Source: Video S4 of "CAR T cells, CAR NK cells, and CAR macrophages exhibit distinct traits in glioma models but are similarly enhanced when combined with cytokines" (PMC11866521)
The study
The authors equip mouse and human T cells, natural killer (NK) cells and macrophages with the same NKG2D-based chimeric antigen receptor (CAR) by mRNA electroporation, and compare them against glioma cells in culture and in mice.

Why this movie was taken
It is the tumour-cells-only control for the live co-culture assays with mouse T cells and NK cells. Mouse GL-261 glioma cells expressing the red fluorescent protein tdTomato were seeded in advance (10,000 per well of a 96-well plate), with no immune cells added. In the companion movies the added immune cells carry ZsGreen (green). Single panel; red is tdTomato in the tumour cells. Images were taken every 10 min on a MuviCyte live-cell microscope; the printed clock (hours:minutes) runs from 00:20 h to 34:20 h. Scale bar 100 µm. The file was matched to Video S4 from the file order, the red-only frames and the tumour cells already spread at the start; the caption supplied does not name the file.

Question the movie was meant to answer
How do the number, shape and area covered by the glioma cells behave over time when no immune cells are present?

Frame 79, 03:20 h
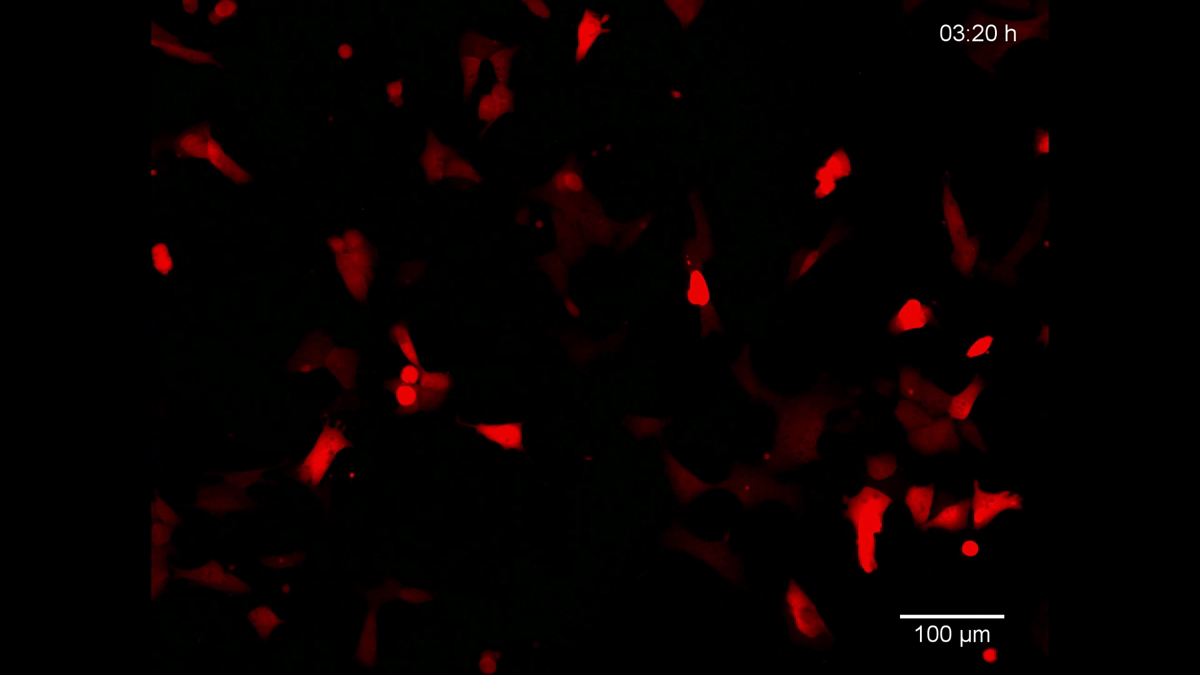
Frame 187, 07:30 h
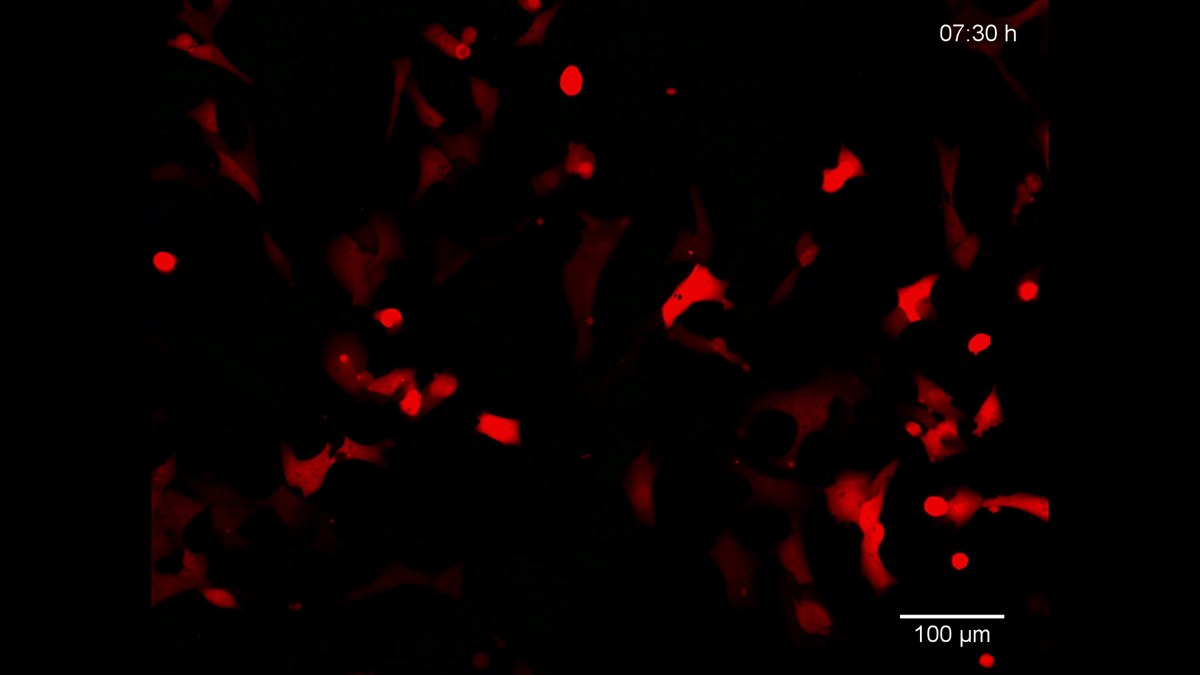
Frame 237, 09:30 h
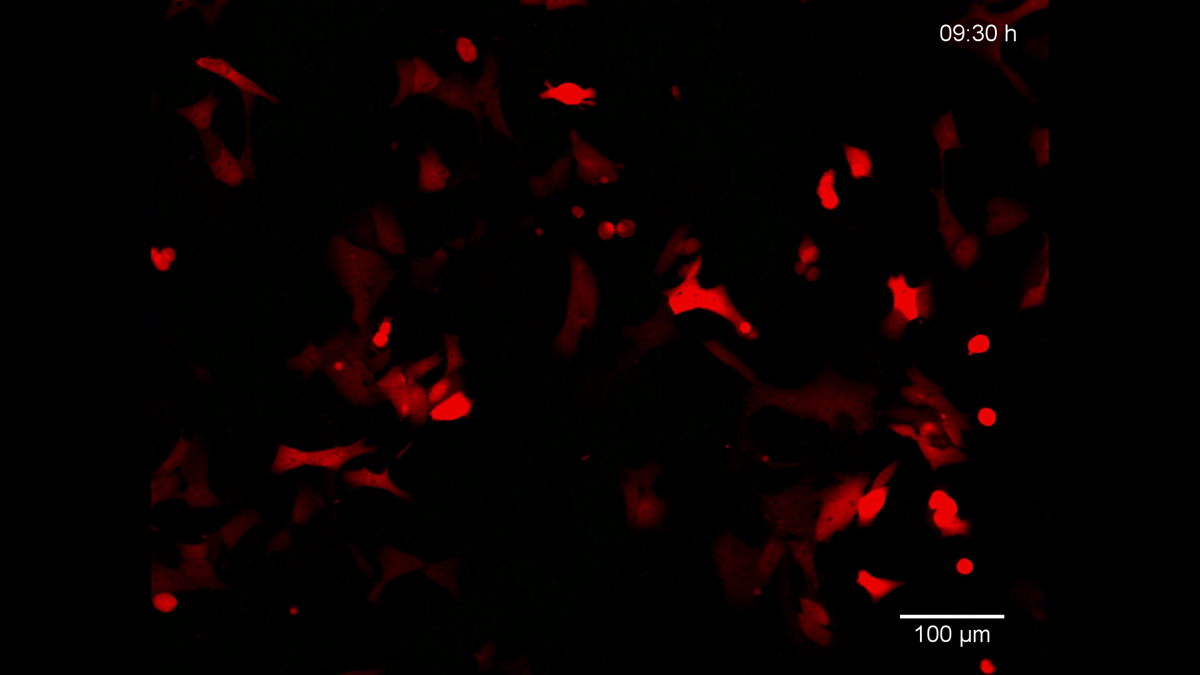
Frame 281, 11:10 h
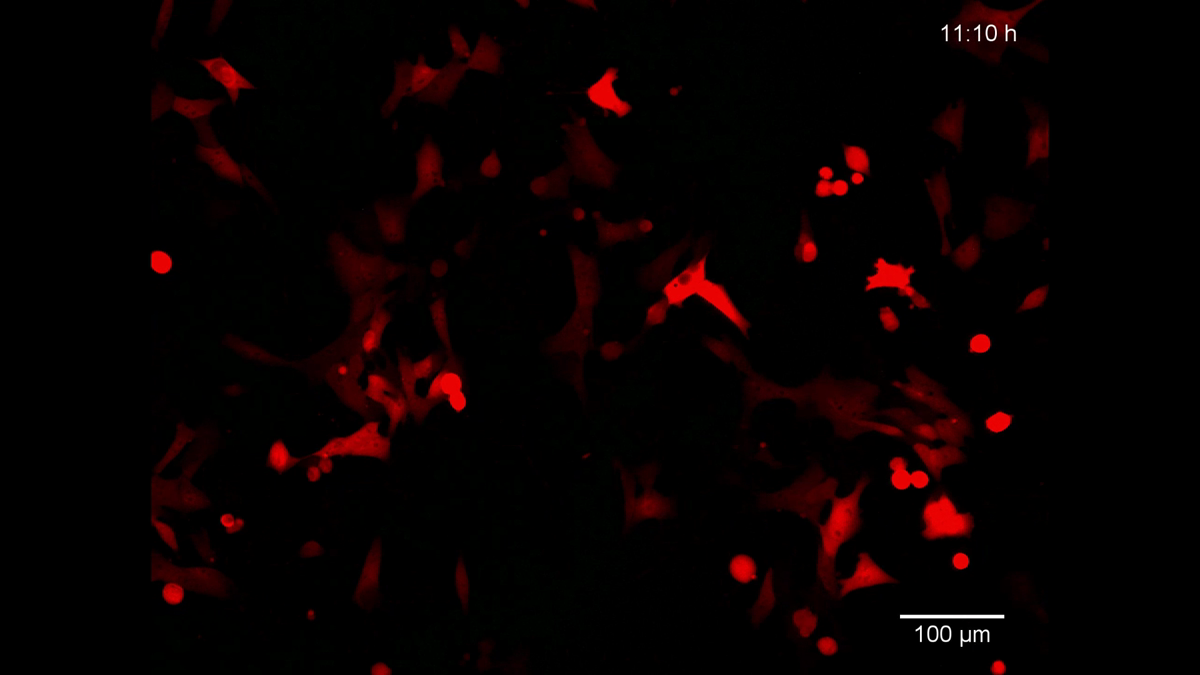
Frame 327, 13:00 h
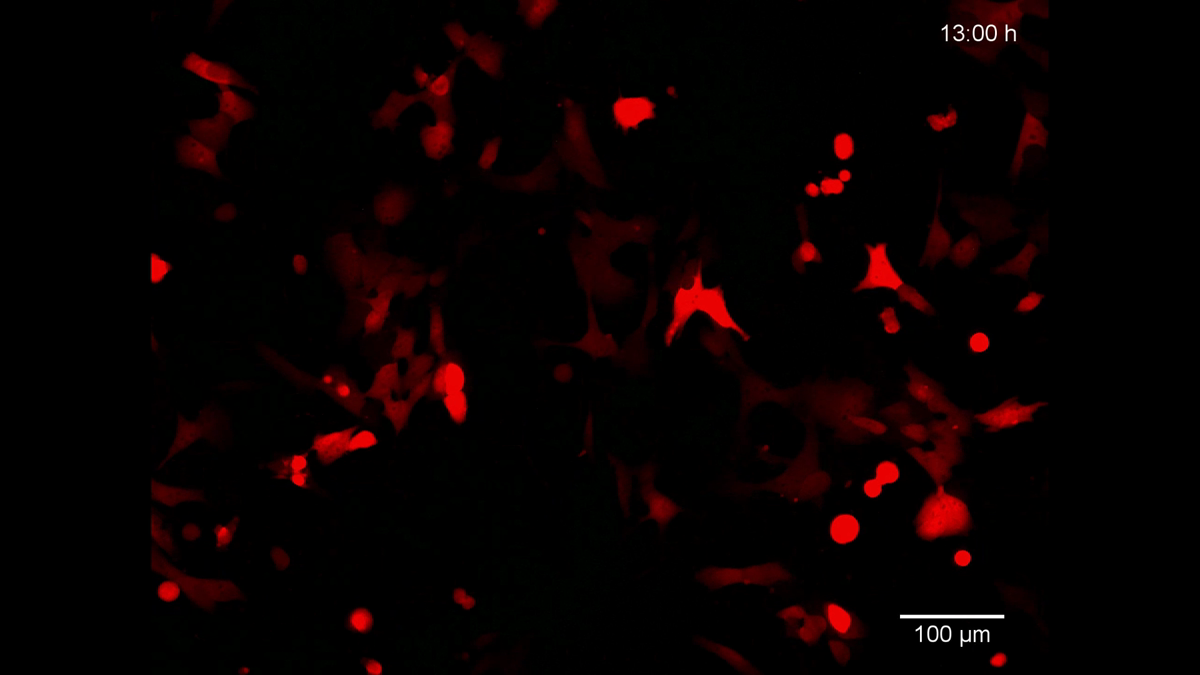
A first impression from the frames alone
One bright lineage shows delayed or reversing cytokinesis in two successive generations. Seen: the bright central cell was two-lobed at 03:00, held one outline for hours, and came apart into two triangular cells only around 14:30. The right one rounded by about 18:50, became two bodies by 19:20 with a thin bridge at 20:20-20:40, and was one continuous body by 21:10-21:40. The left one rounded by 21:40, narrowed into two barely touching bodies at 23:30-23:50, and was one spindle by 24:30. Both then stayed single outlines for the rest of the movie. The notes treat these as separate events, but together they form one family. The probable mitoses lie about 16-19 h apart, which also gives a rough cycle time. Inference: a shared abscission or cytokinesis defect, for example inherited chromatin bridges, tetraploidy or very high tdTomato, could recur in sisters. Overlap, saturated signal or plain narrowing of one cell could mimic it.

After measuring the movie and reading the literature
Dividing glioma cells return to one outline
In one bright glioma family, a mother and then both of her daughters pinched in two and went back to a single outline for hours, but 8 of 11 unrelated dividing cells that could be scored in the same field did so too, and the movie cannot tell whether the bright sisters fused or only lie over each other.

The decisive test cannot be run: no movie here carries a nuclear, membrane or midbody marker. What follows concerns outlines.

The described events are there. A very bright glioma cell rounds up at 02:30-02:50, is two-lobed at 03:00 and compact by 03:20. At no threshold is she two bodies then, so only an indentation is shown. Her single outline lasts about 11.5 h and opens into two cells by 14:40 without another rounding. The right cell rounds, is two bodies at all four thresholds from 19:30 to 20:40, and one by 21:10. Yet at the highest threshold two halves are seen again at 22:10 and 22:40, so a dimmer waist outlived the merge. The left cell rounds at 21:50 and narrows to two bodies at 23:20-23:30, but at the lowest threshold it is always one. Its waist recovers from 0.15 to 0.97 by 24:20. Both stay single to 34:20.

Is it a family trait? Other cells were the control. Of 16 divisions examined, chosen for a two-lobed look, 11 could be scored and 8 of 11 returned to one outline. Three did not do so promptly or at all. Of the 8, two later parted, four stayed single as far as followed, and two were confounded by neighbours. Just two of the lasting cases were unsaturated while merging: x574 and x739, which shows two lobes until 12:20, an even profile by 12:40-14:00 and one large cell to the end. Single clear cases also occur in the mock T-cell movie, where the pair later parted, and in the movie with T cells carrying the signal-less receptor; the macrophage movie is only suggestive.

So a defect special to this lineage is unlikely (under 10%). The field probably mixes lasting failure of division with sisters lying together. The bright cells cannot be assigned: the display is clipped at about 233, the first generation reopened after 11.5 h, and the second is followed for only 10-13 h. For the right cell I put overlap at 55% and regression or re-merging at 45%.

The paper reports tumour confluence, not divisions. Failed late division with return to one body is known in tumour spheroids (PMC5438690) and in heated cancer cells (PMC6721694). New here is only the setting and a two-generation record. Whether failed divisions inflate the confluence baseline was not measured, and light stress was not tested. A nuclear marker, unsaturated exposure and a low-light control would decide it.

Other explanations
1. Overlap or adhesion of complete daughters under clipped display. For: clipping; generation 1 reopened; x846 and mmc3 x615 opened; right waist visible at 215 until 22:40. Against: x739 unsaturated and seamless for hours. About 55% for generation 2 right. 2. Inherited abscission defect (bridges, tetraploidy, high tdTomato). For: 3 of 3 mitoses. Against: 8 of 11 other divisions, mostly dimmer cells; no marker. Under 10%. 3. Light stress making divisions fail. For: imaged every 10 min. Against: nothing tested; no low-light control. Possible, about 20%. 4. Left cell merely narrowed, 90 min after rounding. For: no early furrow; never two bodies at threshold 100. Against: rounding to 474 px, like the other two mitoses (479, 433). About 25%. 5. Splice, drift, repeated frames: rejected; repeats are video padding and neighbours do not jump.

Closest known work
PMC5438690 (opened in part) is nearest: in tumour spheroids, time-lapse shows two daughters moving and then a unique round cell, read as failed cytokinesis giving binucleated cells (about 24-28% at the surface of spheroids). Same: late return to one body in tumour lines, one of them murine. Differs: 3D, nuclear and midbody markers. PMC6721694 (opened in part): cytokinesis failure and cell fusion in heated MGC-803 and MCF-7 cells. Abstracts only: PMC4891019 (cytokinesis regression after chrysotile), PMC11755469 (neighbouring cells mistaken for one binucleated cell), PMC10620154 (illumination causes mitotic defects). Left as new: only the setting (GL-261-tdTomato in 2D) and the following of one family over two generations.

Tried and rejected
Seam search with narrowed colour scales was undecided because of clipping. Area cannot separate one doubled cell from two: each late outline is about 1700 px. Two tracking runs lost the cell at its 66 px jump on rounding; a check replaced them. Threshold test weakened the claim: the mother is never two bodies at 03:00, the left pair never separates at threshold 100, and the right pair's waist reappears at 215. The automatic round-cell finder (44 candidates) includes dead cells, so no rate comes from it. x396 seemed to split, but the second body comes from a neighbour. An earlier loose count of most of about fifteen is replaced by 8 of 11 scorable.

